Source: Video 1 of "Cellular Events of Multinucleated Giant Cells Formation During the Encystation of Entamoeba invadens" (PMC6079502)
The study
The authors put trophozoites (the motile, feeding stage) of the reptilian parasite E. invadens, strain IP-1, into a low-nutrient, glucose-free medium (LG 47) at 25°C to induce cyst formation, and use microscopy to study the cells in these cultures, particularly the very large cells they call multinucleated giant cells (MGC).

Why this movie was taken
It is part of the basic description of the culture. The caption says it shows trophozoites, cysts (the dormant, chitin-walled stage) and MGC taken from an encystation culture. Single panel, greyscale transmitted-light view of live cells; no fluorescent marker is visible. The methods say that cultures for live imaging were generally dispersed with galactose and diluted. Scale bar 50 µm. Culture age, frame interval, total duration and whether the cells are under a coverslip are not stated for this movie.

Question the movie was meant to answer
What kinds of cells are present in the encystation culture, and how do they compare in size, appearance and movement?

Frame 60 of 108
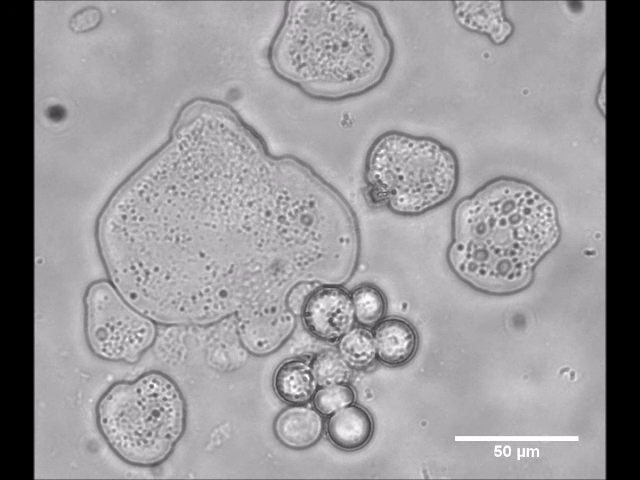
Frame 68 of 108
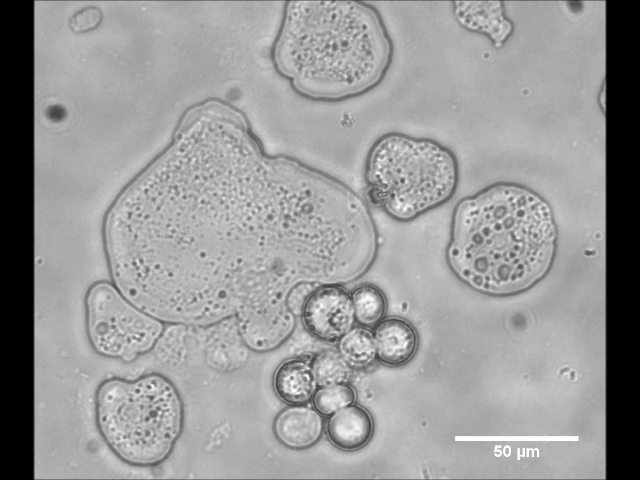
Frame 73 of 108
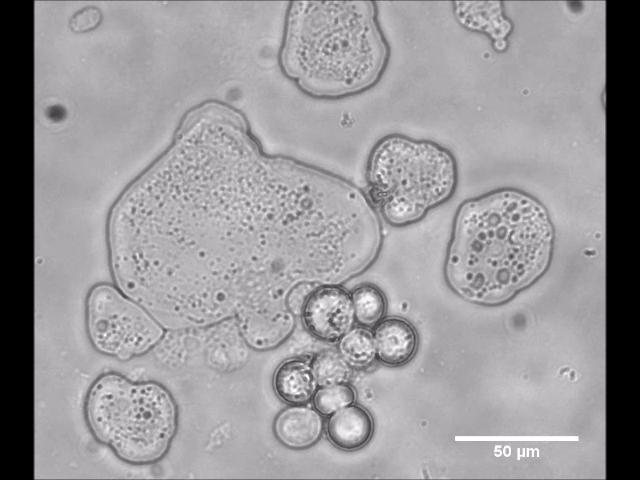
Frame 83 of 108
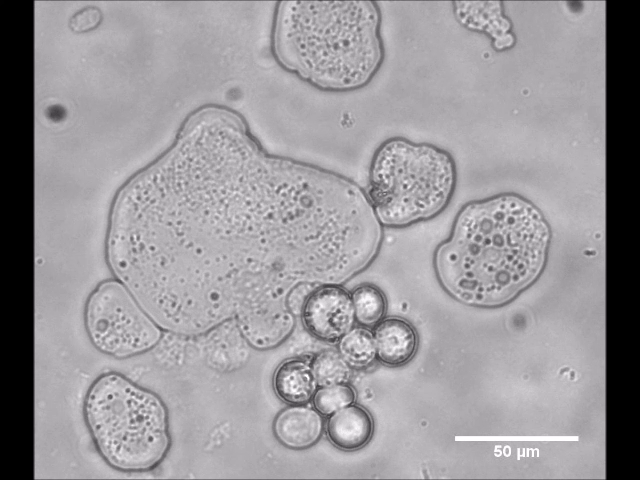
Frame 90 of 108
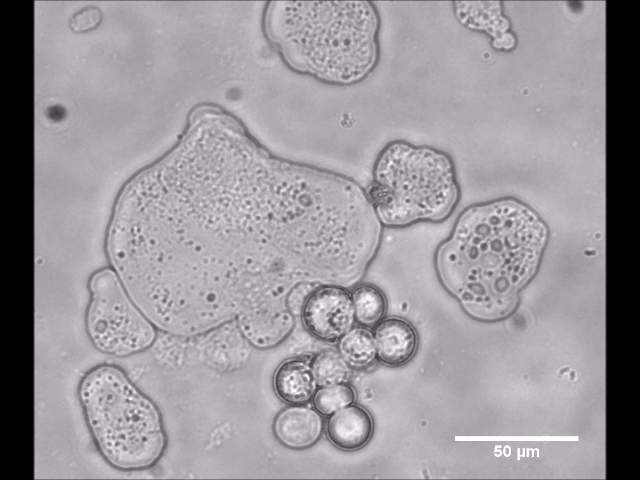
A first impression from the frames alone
Endoplasm turns back at the giant's advancing front and runs rearward along its margin. The dark granules first seen at the cyst-side corner (frames 58-61) appear to slide along the inside of the leading edge (64-70). One dark granule then moves back along the upper margin by roughly 15 µm (76-107), even while the front advances after frame 94. The ring-like vacuole moves in the same sense: first parallel to the front, then a few µm rearward (about 83-107). The notes treat these as separate local drifts. Together they look like one persistent recirculation, as in fountain-type streaming, rather than simple filling of a lobe. A giant cell without stable polarity could use such a vortex to mix its contents. The granule's identity between frames 61 and 67 is inferred from sampled frames.

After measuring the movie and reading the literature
Cell fluid curls back inside a giant amoeba
In one giant Entamoeba invadens cell, two granules that reached the advancing edge of a lobe turned and travelled partly rearward along its side, as part of local swirls that run in opposite senses in the two halves of the cell.

What this cannot show comes first. It is one cell in one movie, one focal plane, with no time scale and no label for actin or cortex. No moving-wall flow model was run, so the cause of the flow is untested. Short windows in three other movies showed no clean swirl (0 of 3, weak).

The giant cell sits beside a clump of cysts and pushes a broad lobe to the right. The question was whether its granular interior merely fills the lobe or turns back at the front.

Two of two granules tracked at full rate turn back. The camera is steady. The granules climb along the inside of the leading edge, slow, and head back along the upper side. The heading of the first swings from 74° to 142° before ending at 125°. Each travels 14 µm between frames 76 and 107, 7-9 µm of it rearward, while the right wall advances about 5 µm. Part of the upward path follows a shoulder that itself rises some 5 µm. The ring-like vacuole drifts about 5 µm in the same sense. The first reader's description holds.

The reading as one persistent vortex does not. Strong bouts occur on the right in about frames 2-20, 57-70 and 86-98, and on the left, turning the other way, in about 30-48 and 70-87. Above threshold the right half is counterclockwise in 57 of 99 frames and the left clockwise in 62, never the reverse; both run together in 27, so they do not strictly alternate. Each side accumulates about a fifth of a turn, so mixing is not shown.

The loop detector gave nothing in cysts or in simulated flows without a vortex, but it also fired in trophozoites, in 30-66 of 99 frames, often at cell edges. Moving edges may therefore create loops, and nothing can be called special to giants. Linked tracks support the arcs but are scattered and not independent of the flow.

The right bouts and the first left bout go with outward movement of nearby wall. A jet into a filling lobe with return flow beside it is the best reading. The second left bout, beside an almost still wall, speaks against filling as the whole account and leaves room for drag by the cortex.

The parts of the paper read, with Figures 1 and 3 and the supplement, report no internal flow. The phenomenon is known in the genus: in E. histolytica, vortices of opposite rotation flank a filling bleb. What remains new is one case in a much larger, multinucleated cell. A next test is the same mapping in several flattened giants with labelled nuclei and actin.

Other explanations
1. One persistent recirculation, as the first reader proposed (about 0.05). For: the sense on each side is constant above threshold, and weak loops (above 0.05) are present in 85 (left) and 91 (right) of 99 frames. Against: strength falls several-fold between bouts and the two halves turn oppositely.
2. Simple filling of a new shoulder, without true return (about 0.13). For: the shoulder wall rises some 5 µm towards granule 1, about half of its upward motion. Against: 7-9 µm of rearward motion while the front goes forward; loops in the flow, with the caveat that moving walls were not simulated.
3. Cortex-driven drag (about 0.1, may coexist). For: left swirl with a nearly still wall, wall-hugging tracks. Against: no marker; untested.
4. Granules swapped or changing focus (below 0.03). Against: a check. The only doubtful stretch is before about frame 61.
5. Drift or codec artefact (below 0.01). Against: checks.
6. Whole-cell rotation (below 0.02). Against: opposite senses in the two halves.

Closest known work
Nearest, opened at matching passages: PMC5569094, BioFlow. In E. histolytica trophozoites two vortices of opposite rotation lie on each side of a protruding bleb, and material flows to the protrusion in a rotating fashion. Same: genus, lobe filling, opposite-handed swirls. Different: single labelled trophozoites; swirls flank one bleb. What is left as new: the same kind of flow in one unlabelled multinucleated E. invadens giant, with one swirl per half and bouts at partly different times.
PMC11302856 (opened at passages): pressure-driven E. histolytica movement has faster streaming; no swirl in the passages read.
PMC4328143 (opened at passages): rearward cortical flow in zebrafish stable-bleb cells, a lead for rival 3 only.
PMC10645513 (search opening only): cortex-driven flow spreading nuclei in the multinucleate Drosophila embryo.
PMC6079502, the source: no internal flow in the parts read.

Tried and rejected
Loose-step tracker jumped between granules 1 and 2 at frames 67-71; replaced.
Automatic rim trace missed the shoulder bulge; and the column minimum for the shoulder in a check probably took granule 1 for the wall at frame 107, so the a check kymograph is used.
Linked granule tracks used optical flow as a guide, so they are not independent, and they are scattered: left, frames 31-57, radius 30-50 px, 34 tracks, -38 ± 31°, 12% opposite; right, 88-107, radius 10-30 px, 15 tracks, +51 ± 40°, 20% opposite; right, radius 30-50 px, 23 tracks, +16 ± 30°, 39% not counterclockwise. 
Trophozoite loops: 30-66 of 99 frames; the strongest sit at or beyond the cell edge. They neither show nor exclude swirls in small cells, so nothing is claimed as special to giants.
Strict alternation of the halves: rejected (27 of 99 frames both on).
Single persistent vortex: rejected. Physical speeds: not given, frame interval unknown.

